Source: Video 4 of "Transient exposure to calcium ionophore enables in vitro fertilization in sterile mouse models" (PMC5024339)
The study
The authors expose sperm from several infertile knockout mouse lines to a short pulse of the Ca2+ ionophore A23187, wash it out, and examine motility and fertilization in vitro.

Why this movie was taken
It shows the treated sample of one line, Slo3 knockout (C57BL/6J background), which lacks the sperm-specific K+ channel SLO3; a separate movie shows untreated Slo3 knockout sperm. Cauda epididymal sperm were given 20 µM A23187 for 10 min in TYH medium, washed twice by centrifugation, and by protocol incubated in ionophore-free capacitating medium for a further 1 h 20 min. They were filmed in a 100 µm deep chamber at 37 °C with a 20x objective on an inverted microscope. Single panel, transmitted light, greyscale; no fluorescent marker. Methods give 15 s per recording; no clock or scale bar is visible, and the file contains many repeated frames, so playback timing is uncertain.

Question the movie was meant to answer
How do Slo3 knockout sperm move after the ionophore pulse and washout, including the form of the tail beat and the distance travelled?

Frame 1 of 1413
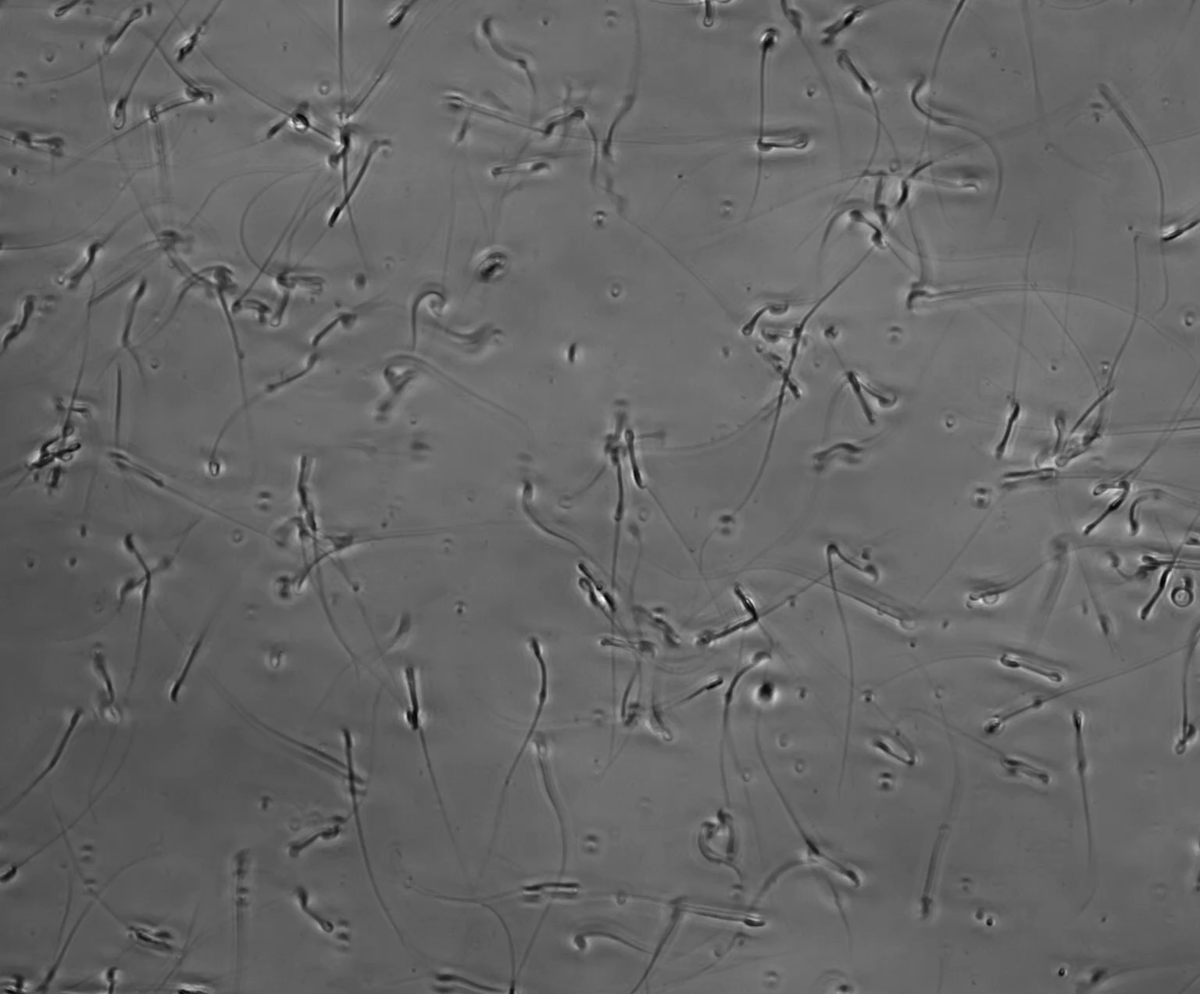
These are mouse cauda epididymal sperm, each with a hooked head, a thick midpiece packed with mitochondria and a long thin principal piece. Dynein motors slide axonemal microtubules to bend the tail. In normal mouse sperm, capacitation raises bicarbonate-driven cAMP/PKA signalling and internal pH; SLO3 opens, K+ leaves and the membrane hyperpolarizes, favouring Ca2+ entry through CatSper, the principal-piece channel that drives the deep, asymmetric bends of hyperactivation. Without SLO3, that voltage step fails. A23187 carries Ca2+ across the membrane independently of channels, so the experiment asks whether a transient Ca2+ load, later washed out, can bypass the missing step.

The population is crowded and mixed in form. Some sperm hold nearly straight or gently curved tails, while many are sharply angled or folded back into hairpins, with two segments lying side by side. Other work links hairpins in Slo3-null sperm to poor volume regulation and swelling, so much of this folding is probably a fixed defect that the ionophore may not correct, although a deep bend caught mid-beat could look similar. Several sperm cluster or cross, perhaps partly from centrifugation. One frame cannot show which cells are beating or advancing; changing curvature and displaced heads will have to answer that.

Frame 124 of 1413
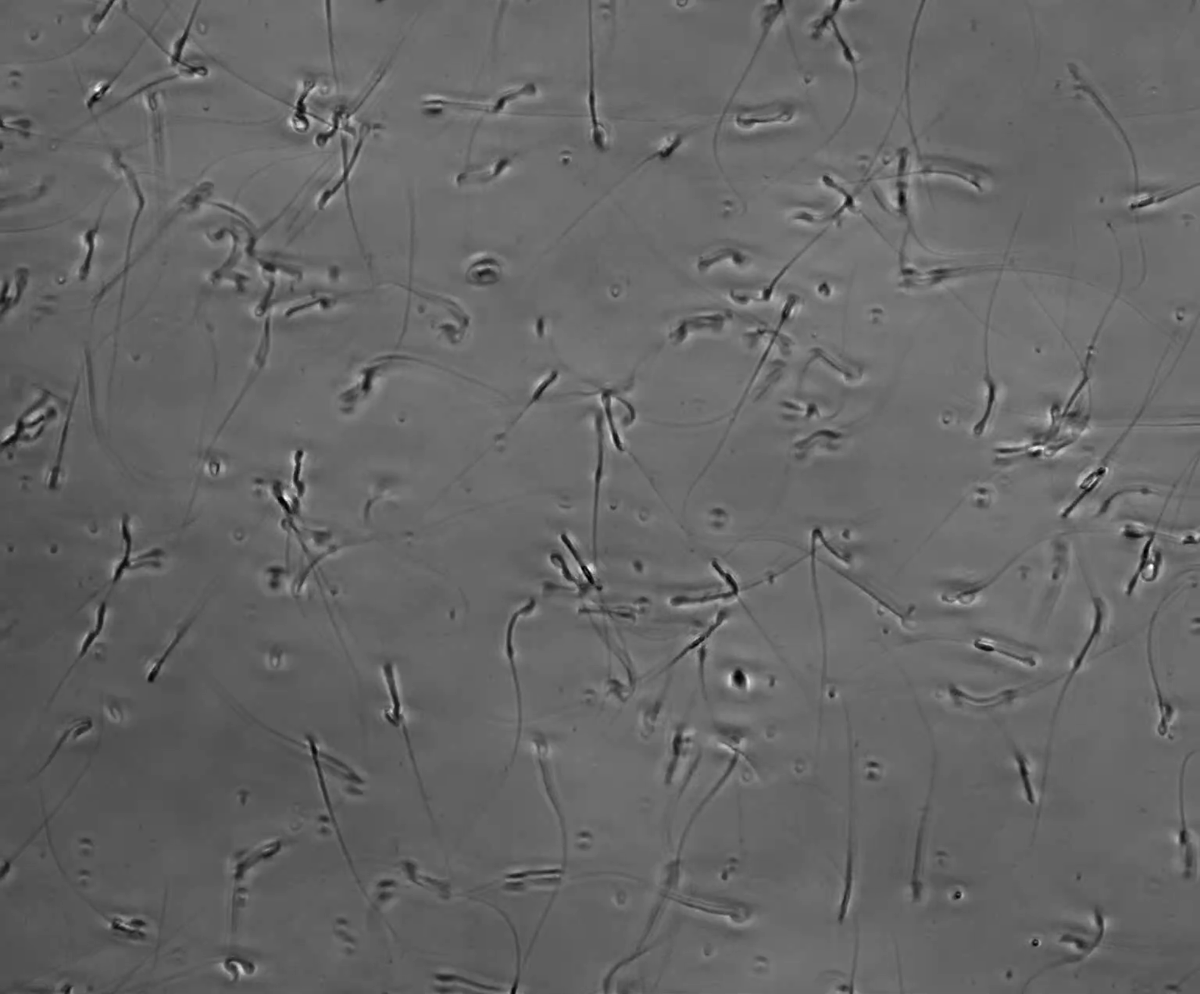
The sperm split into two functional groups: some axonemes are actively bending, while many folded cells make little headway. Near the centre, one sperm's head and midpiece swing from nearly straight into a bend, straighten, then bend again while the cell stays roughly in place, so its dynein is working, but the force goes into lateral movement, probably because the cell is tethered. In the open area beside it, other sperm appear, shift and leave between samples, some with deep hook-like curves. Those curves would fit Ca2+-supported, high-amplitude bending, but the sampling cannot establish a repeated asymmetric beat or hyperactivation.

Several hairpins keep their fold throughout, which weakens the mid-beat explanation for those cells and favours a lasting shape defect. Many of them shift slightly in the same direction as passive particles, so that displacement is drift, not swimming. The ionophore's contribution cannot be judged without the untreated sample.

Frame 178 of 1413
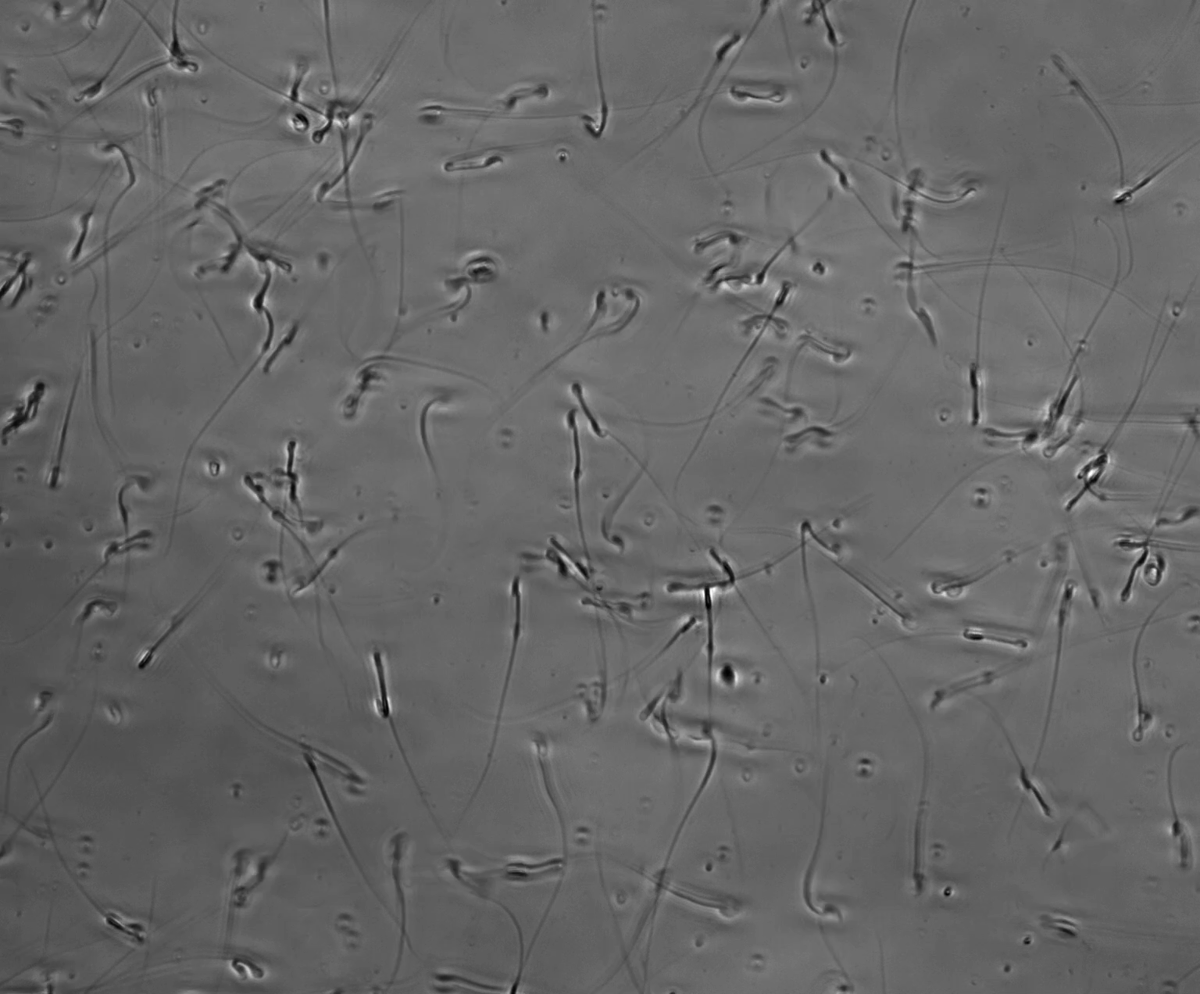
The axonemes of the motile minority keep cycling, but most of that work turns the cell in place. Left of the central cluster, one sperm's anterior end is hooked, straightens, hooks again and straightens, while its long tail barely shifts beyond the common drift. In the upper right, another swings its head and midpiece from sideways to steeply downward about a nearly fixed tail. Dynein therefore still has ATP and can generate large bends; attachment or crowding probably limits travel.

In the open area left of centre, a sperm bends into a deep C and then opens into a hook, apparently advancing only a short way. If this is one cell throughout, high curvature with little progress resembles hyperactivation and fits restored Ca2+ drive without SLO3, but the sparse sampling leaves its beat asymmetry unproved.

Many hairpins keep their fold, including those beside the lower right sperm, strengthening the case for a fixed defect that the pulse has not reversed in these cells.

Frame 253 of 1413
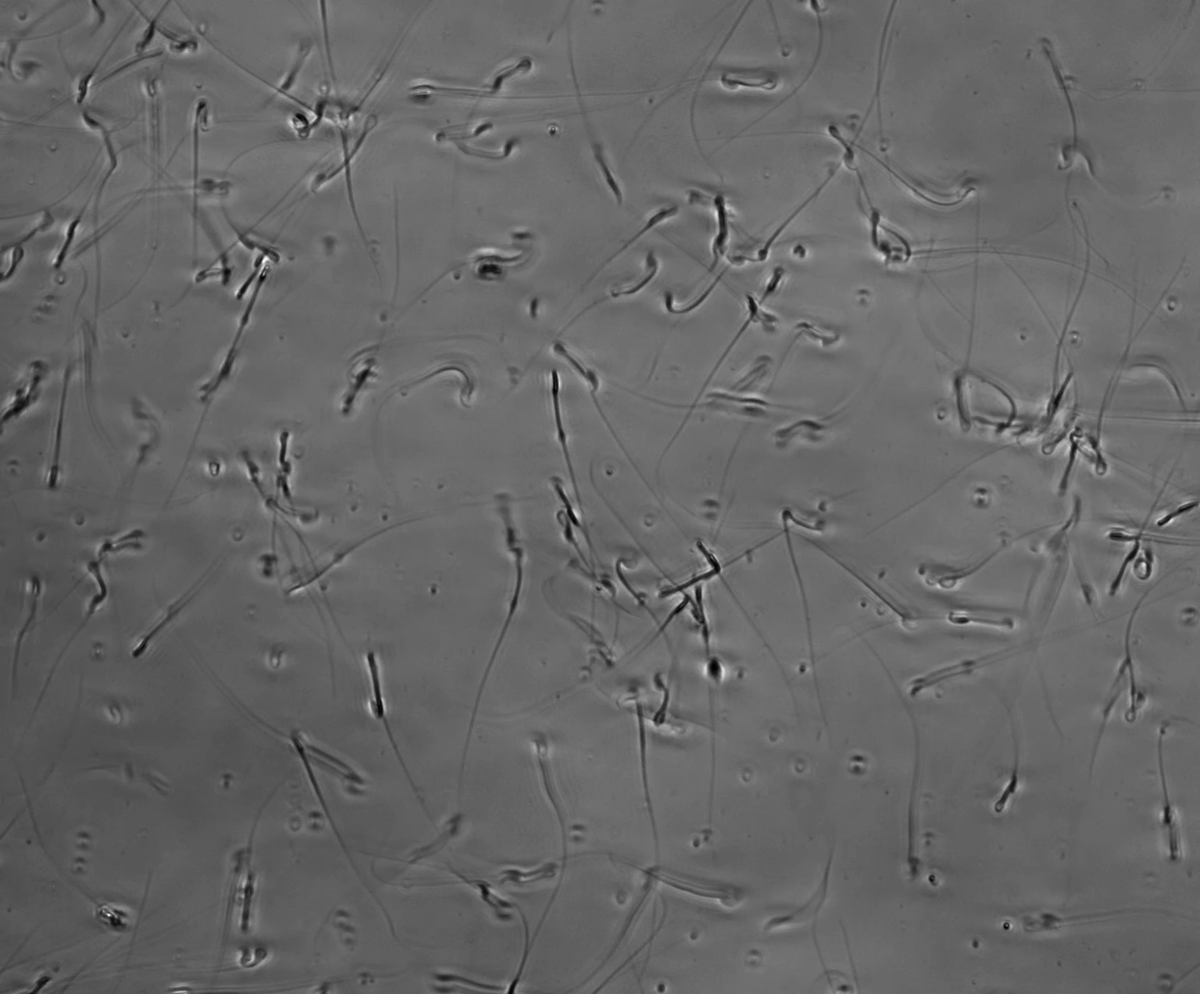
The motile sperm are still converting dynein force mainly into large bends, though a few now gain some ground. The tethered sperm left of the central cluster completes another cycle, with its anterior end sweeping sideways, hooking and straightening again. Near the lower centre, another alternates between hooked and nearly straight. Both show sustained axonemal cycling, so ATP supply has outlasted the pulse and washout.

Above the central cluster, two neighbouring sperm first bend and spread their heads almost in place, then appear to advance together by a fraction of a cell length. The sperm in the open area left of centre curves to the same side whenever clearly visible and travels little. That one-sidedness fits a Ca2+-biased, hyperactivation-like beat but is still not proof.

Most hairpins stay folded. One in the upper left seems to open into a fork, so some folded cells may still flex, unless another sperm overlaps it.

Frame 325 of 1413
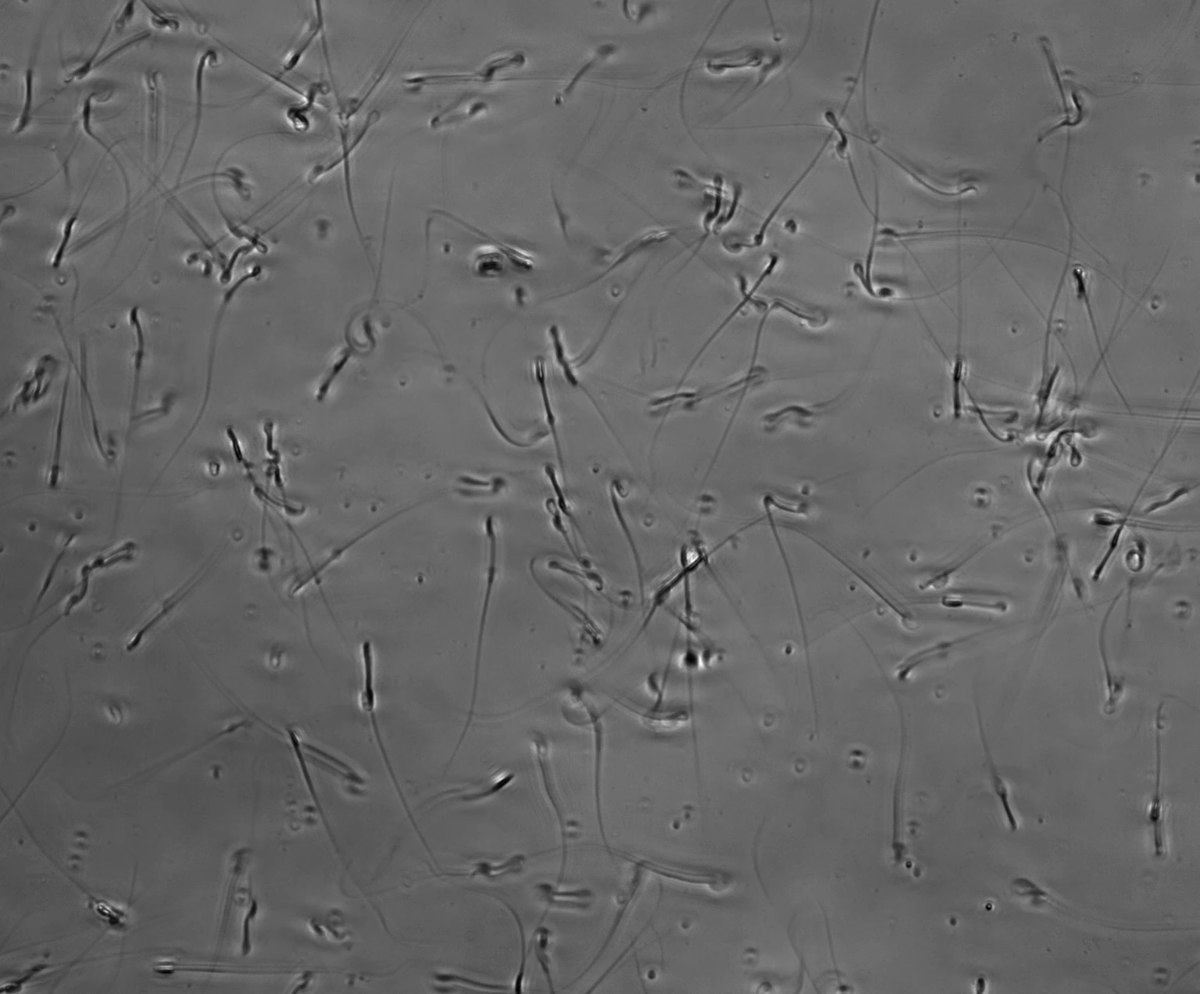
The motile minority keeps beating without visible fatigue, still mostly in place. Beside the central cluster, a sperm repeatedly coils into a hook and unrolls to nearly straight, while its neighbour left of the cluster goes on hooking and straightening. On the right, an upright sperm and the cell lying across its foot form a lasting L; early on, the curved end of another sperm swings across them and briefly closes what looks like a loop, so this is not a locked bend opening. Just beyond it, a free sperm arrives, ends up in a deep C bent to one side, and still gains about two head-and-midpiece lengths.

In the open area left of centre, what is probably the same free sperm holds its hook to one side through half the interval, straightens, and advances about a head-and-midpiece length toward the central cells. At the close its bend turns the opposite way, so the one-sidedness is not fixed: the beat may be less asymmetric than it looked, or the cell may have rolled over.

The classic hairpins, including the isolated pair of parallel segments right of centre, drift and tilt a little, so the pulse has left their folds uncorrected.

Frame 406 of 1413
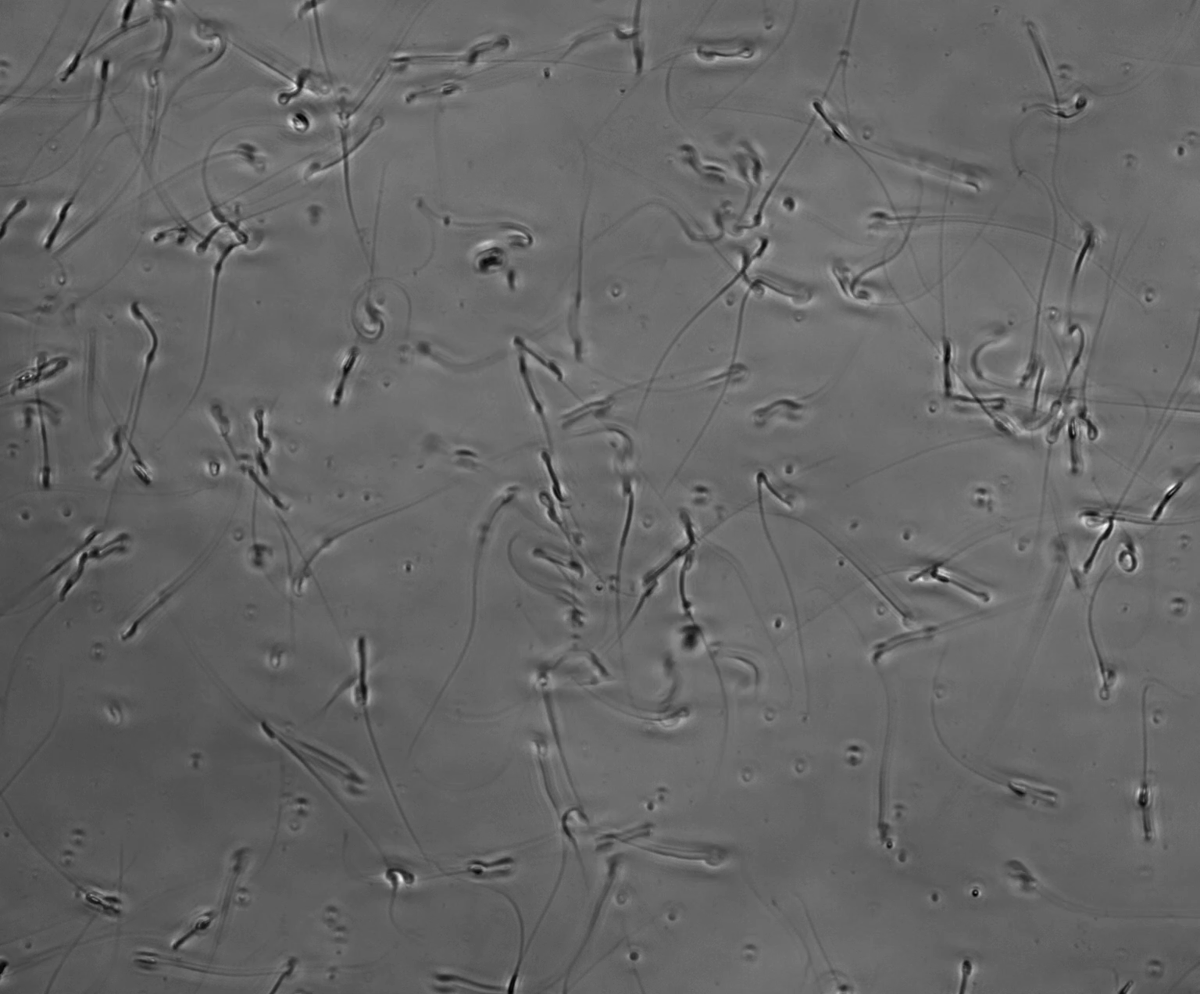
The beating sperm keep spending much of their force on bending, most clearly at the right, where several heads are caught in a tangle. Above it, one sperm's anterior end hooks, straightens and hooks again, ending straight, while the cell stays near the same place. Within the tangle, another bends from a U into an open C without escaping. Dynein is thus producing high curvature, but attachment or entanglement probably stops this from becoming progress, so poor travel here is not by itself a measure of weak motor output.

The free sperm from the open area left of centre shows the other outcome. It slips across the tethered cells above the central cluster, bending first into a U, then hooking, arching and hooking again, and comes out beyond them about one and a half head-and-midpiece lengths farther on. Its bends turn to both sides, so deep curvature and alternating dynein activity can carry a cell slowly through obstacles.

The isolated hairpin right of centre pivots early and then lies against its neighbour, its fold unchanged. A passing sperm or weak beating of its own could turn it, yet neither opens the bend, consistent with a structural defect that Ca2+ loading does not reverse.

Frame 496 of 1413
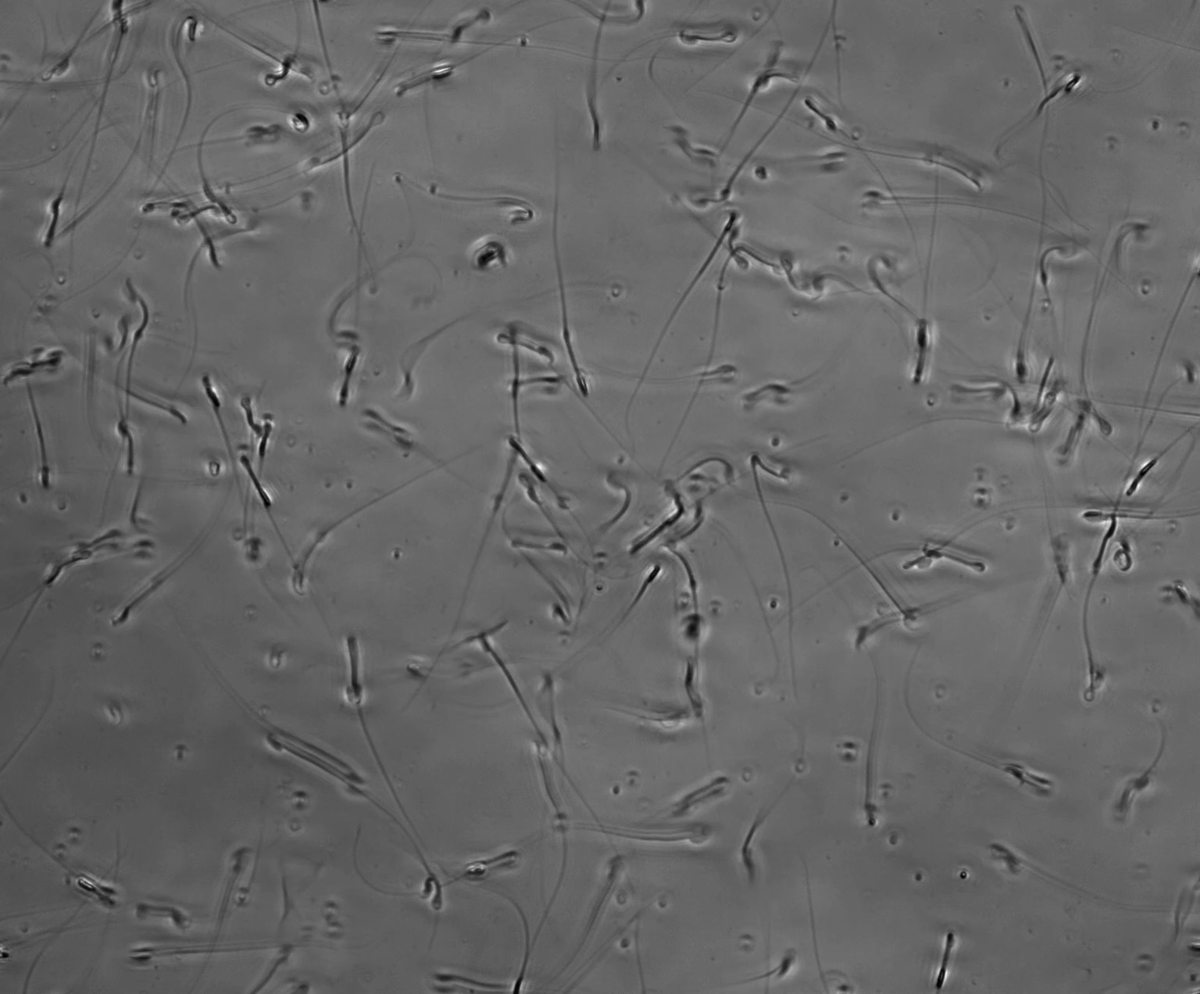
The axonemes keep working, and one cell now escapes the tangle on the right. In the upper right, a sperm tethered along its tail bends its anterior end into a hook that deepens steadily to the same side through most of the interval, the kind of sustained one-sided curvature expected when Ca2+ biases dynein. Beside it, a second sperm first hooks low in the tangle, then straightens and climbs past by more than a head-and-midpiece length before bending near the top. Seen together they can look like one cell reversing its beat, but they are two, and the first shows no reversal.

Just below, a hairpin stays folded while the thin tail that appears to emerge from it swings from an upward curve through an S toward the tangle. If the tail is its own, the axoneme beyond the fold is still powered, and the fold probably misdirects the thrust; another sperm crosses here late, so ownership is uncertain. Left of centre, a tightly looped sperm holds its curl in image after image until the very end, then opens, so even prolonged curling need not be permanent.

Forward travel is not rare. The free sperm that crossed the tethered cells continues right, alternating U-shapes and hooks, and another sweeps across the open area below the cluster by well over a head-and-midpiece length.

